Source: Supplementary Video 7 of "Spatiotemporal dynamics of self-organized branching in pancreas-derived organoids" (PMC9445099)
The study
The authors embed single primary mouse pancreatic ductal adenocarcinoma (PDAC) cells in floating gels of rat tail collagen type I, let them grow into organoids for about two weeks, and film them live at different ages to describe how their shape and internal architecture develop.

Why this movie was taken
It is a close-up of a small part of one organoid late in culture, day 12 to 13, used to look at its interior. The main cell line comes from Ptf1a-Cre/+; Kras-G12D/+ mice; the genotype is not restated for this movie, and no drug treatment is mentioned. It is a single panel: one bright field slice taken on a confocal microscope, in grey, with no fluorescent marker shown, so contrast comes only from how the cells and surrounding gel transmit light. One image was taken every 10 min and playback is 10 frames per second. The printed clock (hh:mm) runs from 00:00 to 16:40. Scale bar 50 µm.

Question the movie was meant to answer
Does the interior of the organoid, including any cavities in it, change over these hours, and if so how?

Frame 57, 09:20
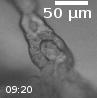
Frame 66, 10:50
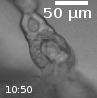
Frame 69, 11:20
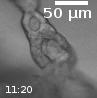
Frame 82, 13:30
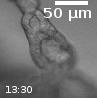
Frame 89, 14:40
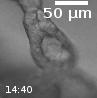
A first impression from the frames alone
An upper compartment rounds up, holds, buckles into a three-rayed line and may reopen: a candidate inflation-deflation cycle. Seen: a dark smear becomes an indented outline (09:20-09:50) and a smooth oval of about 17 by 21 µm (10:00-12:20). The oval becomes pointed (13:20-13:40), shrinks to a jagged, branched contour (14:10) and then to a line. Curved borders enclose a pale area again near 16:20-16:40. Established: transient microlumens inflate and deflate in PDAC organoids (PMC11269295). Inference: unfolding, tautness and then buckling fit gain and loss of fluid, and a three-rayed remnant would fit collapse onto a contact between three cells. Persistent granules also permit an engulfed or dying cell (cell-in-cell), and a focal plane creeping through a fixed vesicle gives a similar sequence.

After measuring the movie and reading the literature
Small organoid cavity shrinks as its neighbour grows
In one tumour organoid branch (a single event), a small oval that the authors call a tiny cavity enlarges for about three hours and then shrinks to a forked line while the outline of the larger cavity next to it widens; this most likely shows the fusion the authors report, but a slow focus drift and the lack of depth data prevent proof.

In the upper segment of one late pancreatic tumour organoid branch, an oval outline really does appear and vanish. It sharpens out of a smear near 09:20, grows to 282 µm² (17 x 21 µm) at 12:30, turns pointed, and shrinks to 125 µm² by 14:30, leaving a forked line. It does not hold a fixed size and does not visibly refill: the pale area of the last hour lies about 12 µm away, where a pale neighbouring cell was already visible at 12:30. The 'cycle' reduces to one rise and one fall, n = 1.

What makes this undecided should come first. There is one slice, no marker and no z-stack, so lumen identity, volume and a channel are untested. Focus creeps throughout. A focal plane moving through a fixed ellipsoid fits the oval's area (R² 0.961) as well as inflation and deflation do (0.956), and added blur alone can lower the tracked oval from 284 to 189 µm².

The first reader missed the larger cavity below. Its outline grows at 40 µm²/h, then 163 µm²/h from 12:50 to 14:20 as the oval shrinks, then hardly at all. That step appears in 24 of 24 tracker settings, and blur alone does not produce it. Fixed rays, however, show the wall moving on some sides only.

The simplest biological reading is that the two cavities joined, or that the small one drained into the large. This agrees with the authors, who print this structure in Fig. 3e as a swelling microlumen and call the outcome a single lumen. By eye, their last panel matches the movie at about 13:50-14:00, before the small compartment has closed. Steady sharpness of the upper-left edge and a dark, angular outline favour real shape change in the falling half. The rising half is weaker, since focus was still improving until about frame 50-55. A rounded or engulfed cell remains possible, because the oval's interior never becomes clearly bright as the main cavity's does.

The mechanism is known. The group's later paper reports microlumens that grow then deflate as fluid passes along a branch; theory predicts that one coupled lumen can empty into another. Supplementary Fig. S3 shows dextran in some lumens, but not this event. No other opened movie can resolve it.

Verdict: a real image change, one example, most likely the reported fusion seen to a later stage. Z-stacks with a fluid dye and a nuclear label would decide.

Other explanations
1. Focal plane or branch tilt creeping past fixed cavities (about 30%). For: monotonic sharpness changes; a parabola fits the upper area as well as a cycle; blur shrinks the tracked upper outline. Against: steady upper-left edge, angular dark outline, and a main-cavity step that blur does not reproduce; transmitted light sections weakly (established knowledge). A true change of plane, as opposed to blur, could still alter both outlines if the cavities lie at different depths; only a z-stack would exclude it.
2. A rounded, engulfed, extruded or dying cell rather than a lumen (about 12%). For: granules inside; interior 10-14 grey levels darker than its surround in frames 46-66 and about equal later, whereas the main cavity reaches +24. Against: brightness depends on focus; no fragments or daughter cells identified. No nuclear label, so untested.
3. Independent leak or reabsorption with refilling, the first reader's cycle (about 8%). For: shrinkage to cell contacts. Against: the late pale area is elsewhere and pre-existing, so no second half of a cycle is seen; the main-cavity gain would be coincidental.

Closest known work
Nearest: PMC11269295 (opened), the follow-up on PDAC organoid lumens. Same: clear microlumens nucleate, swell and fuse; a fluid pulse along a fault line makes transient microlumens that grow then deflate (Fig. 2H, Video S4). Differs: frames 67 min apart, a travelling pulse; no paired area trace of a microlumen against its neighbour in the passages read. Its median swelling rates, 719-792 µm²/day (about 30-33 µm²/h), make the main cavity's 20-40 µm²/h ordinary. Left as new: only one example at 10 min resolution of a microlumen closing while its neighbour's outline steps up.
PMC8445475 (opened): theory; two coupled lumens may coarsen (one empties into the other), coalesce or collapse. No experiment on this tissue.
PMC12807866 (opened): pancreatic organoids; raised permeability collapses lumens and slow fusion is modelled. Differs: drug-induced collapse, spherical organoids.
PMC9445099: the source (opened).
PMC8419000 (intestinal organoid inflation-collapse) could not be opened; known only from a citation in PMC12807866.

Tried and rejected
First contour tracker locked on the outer branch edge; discarded for the oval and used only to place the late pale area. Second tracker used a temporal prior, so it was rerun from fixed centres with 24 settings and no prior: both main results stayed, although one frame (62) had a wide spread for the main cavity, and the early rise held in 21 of 24. Blur as the cause of the main-cavity step: rejected (760-778 µm² at all blurs); blur as a contributor to the upper fall: not rejected. Frame differences showed a small rise near frames 81-84; only a reversing 0.6 px jitter was found. Area curve shape as a test of real deflation: undecided. Wall rays at 150 degrees jumped between edges and were not used; those at 180 degrees do not show the step. Refilling at the same site: rejected on position. The look for repeats in Videos 4, 5, 6 and 10 was by eye and limited by resolution, so it does not count as absence.

